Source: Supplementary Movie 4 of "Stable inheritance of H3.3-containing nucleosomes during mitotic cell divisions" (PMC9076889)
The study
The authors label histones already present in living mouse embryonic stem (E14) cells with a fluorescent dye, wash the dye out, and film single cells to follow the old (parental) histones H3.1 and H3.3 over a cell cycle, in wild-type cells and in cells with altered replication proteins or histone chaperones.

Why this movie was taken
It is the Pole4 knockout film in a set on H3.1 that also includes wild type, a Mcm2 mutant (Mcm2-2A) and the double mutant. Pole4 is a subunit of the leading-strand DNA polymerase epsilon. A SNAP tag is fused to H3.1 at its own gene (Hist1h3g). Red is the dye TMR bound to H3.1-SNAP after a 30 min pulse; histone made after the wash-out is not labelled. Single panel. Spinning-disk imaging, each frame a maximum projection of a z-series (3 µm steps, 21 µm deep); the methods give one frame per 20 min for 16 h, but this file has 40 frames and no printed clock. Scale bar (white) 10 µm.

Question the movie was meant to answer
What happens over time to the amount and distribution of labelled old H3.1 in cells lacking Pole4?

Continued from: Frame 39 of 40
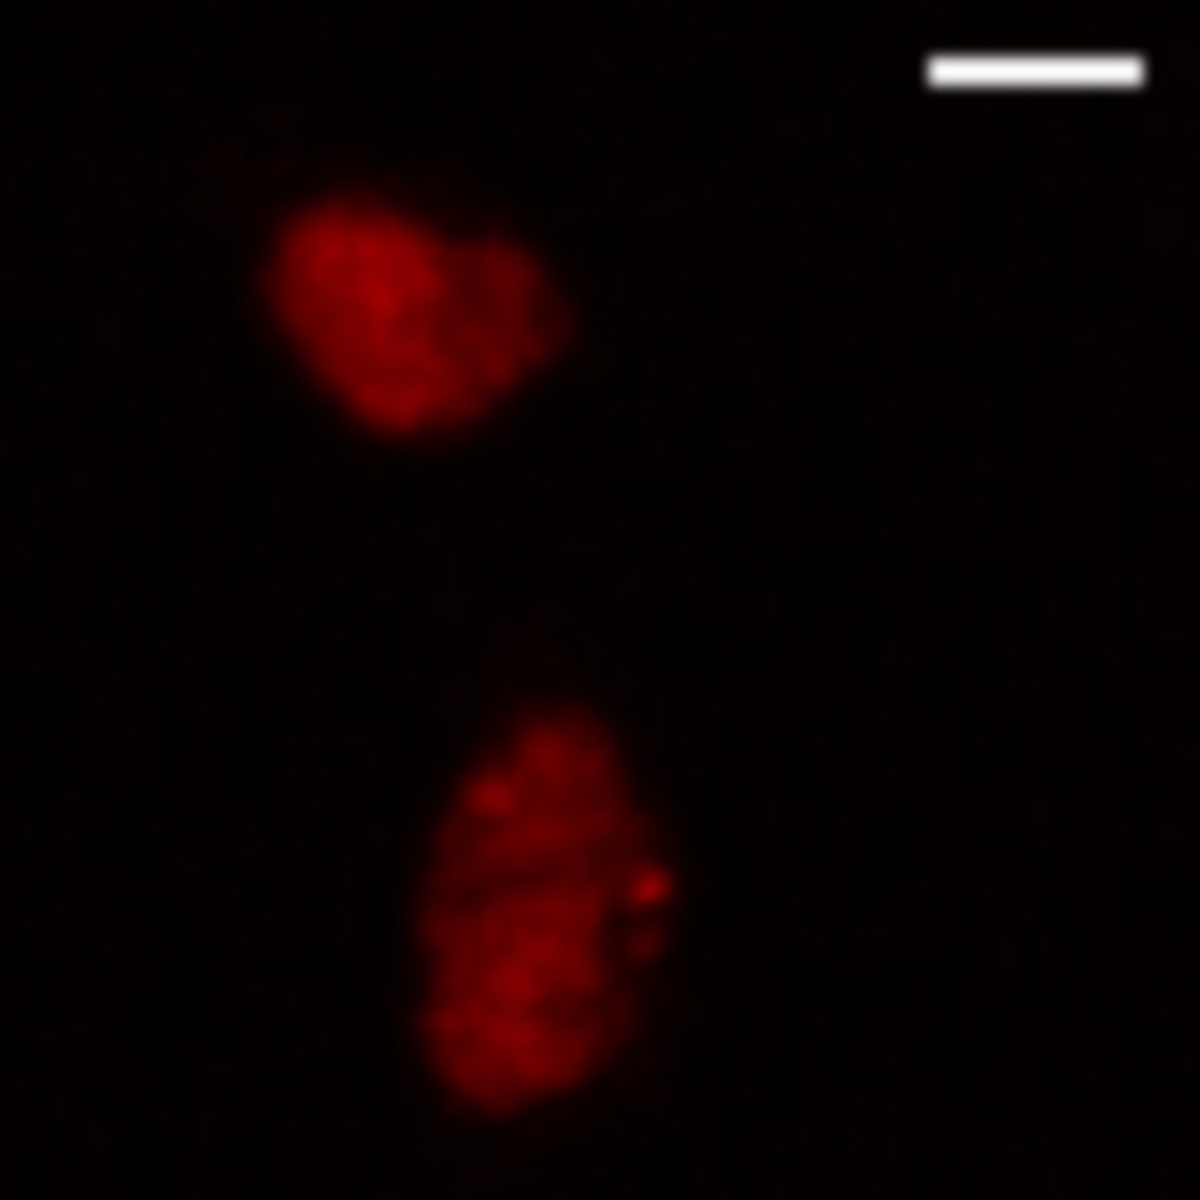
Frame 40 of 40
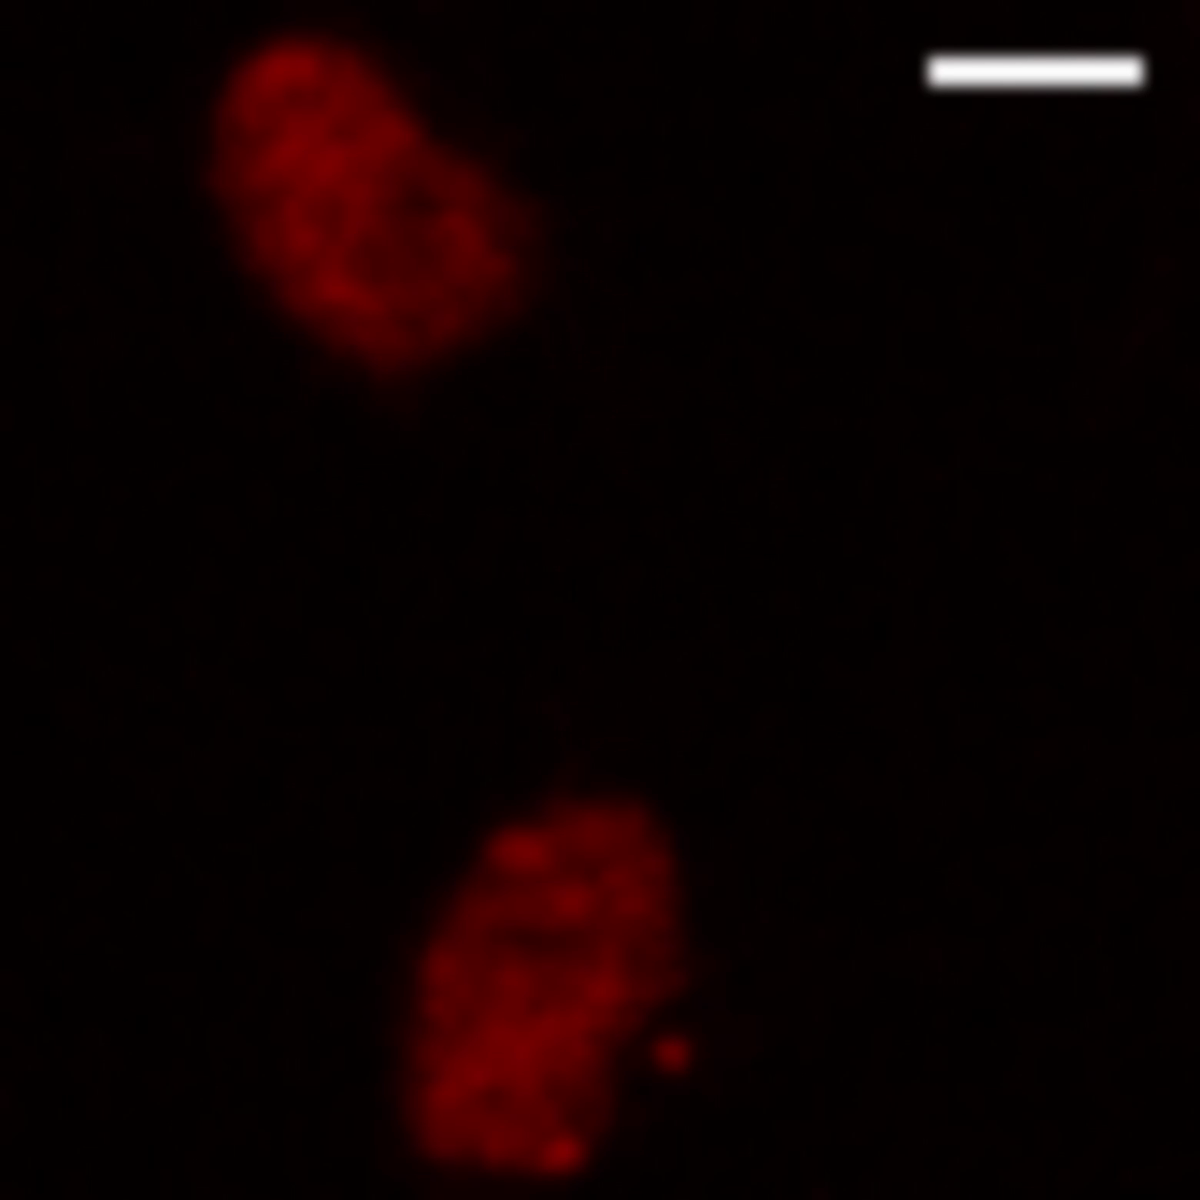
The daughters continue through early G1, spreading their nuclei and reorganising chromatin that still carries old H3.1. The smaller nucleus lengthens from about 14 to 17 µm and dims to nearly the other's brightness, which supports the earlier reading that it had simply spread less; the two summed shares are now about 48:52. Histone-poor spaces now show inside it, probably reforming nucleoli. In the larger nucleus, the cleft has shrunk to a small gap. The cells keep moving apart, their nuclear centres now about 37 µm from each other.

One labelled body lies clearly outside the larger nucleus, beside an indentation, so it is not a chromocenter. A micronucleus or dye-bearing vesicle still fits. A bright spot at the nuclear tip may be the second.

This Pole4-null cell thus passes nearly all the label it carried into mitosis to its daughters, which together hold about 95% of the mother's last interphase signal and about 85% of that in the first frame. MCM2-dependent recycling may suffice for this. Modest loss, or a shift between strands, would need quantification across many cells of each genotype.

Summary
Old H3.1 in this Pole4-knockout cell stays in chromatin and passes to both daughters. Replication forks displace old histones, which recycling factors return to daughter strands; histone made after the pulse is dark. Times assume 20 min per frame.

Through interphase (frames 1–36, about 0–11 h 40 min), the nucleus enlarges by about a third in projected area and reshapes. Average TMR signal falls by about 30%, but the signal summed over the nucleus stays level to about frame 28 (9 h) and then drops by only about 8%. Foci, probably chromocenters, surround a probable nucleolus from frame 7 (2 h). Small labelled bodies move around, and probably across, the nucleus. By frame 37 (12 h), H3.1 lies on condensed mitotic chromosomes, and compaction accounts for its brightening. By frame 38 (12 h 20 min) the cell has separated two masses that share the label about 46:54. By frame 40 (13 h) the daughters have decondensed, spread and moved apart, with a 48:52 share. Entry into mitosis implies that some or all of S phase was filmed, but replication itself is unlabelled, so the signal cannot be tied to it.

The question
The movie answers this partly. The amount of labelled old H3.1 hardly falls in interphase: the dimming is mostly the same label spread over a larger nucleus (frames 1–28), with a small late decline (frames 28–36) that bleaching, turnover or a change in nuclear thickness could produce. The two daughters together keep about 95% of the mother's last interphase signal and about 85% of the first (frames 38–40). The distribution remains chromatin-bound, enriched in foci around the nucleolus before mitosis and smoother afterwards. Pole4 is therefore not required for bulk retention in this cell. In the companion films, one cell each, the wild-type cell also enlarges and dims with a level summed signal, while the Mcm2-2A and double-mutant cells decline by about 13–15% before mitosis. Maximum projections measure amount only to within about 10%, so these differences cannot be ranked. A modest loss or a shift between strands would be missed. Judging that needs integrated signal from many cells, bleaching controls and, for strands, sequencing.

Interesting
1. The small bodies persist through interphase, and similar ones accompany one daughter (frames 1, 15, 40), with a labelled piece made of two spots beside the mitotic chromosomes (frame 37). The wild-type film's cell shows none, but that is one cell. They could be micronuclei from faulty segregation or replication stress, or dye-filled vesicles. I am moderately confident that they are mobile and unsure of their identity. Tests: DNA, lamin and centromere staining, a no-SNAP dye control, and counts against wild type.

2. The daughters show fewer distinct foci than their mother (frames 27, 40). Chromocenters may not yet have regrouped, or old H3.1 may have been diluted there. Early G1 timing is the simpler explanation; confidence is low. Test: follow daughters for hours with a major-satellite marker.

3. The daughter nuclei separate from about 16 to 37 µm in roughly 40 min (frames 38–40). The wild-type daughters do much the same, from about 18 to 35 µm, so this looks like ordinary behaviour of these sparsely plated cells and not an effect of Pole4 loss. The separation is clear; its cause is a guess. Tests: varied plating density, and many divisions of each genotype.

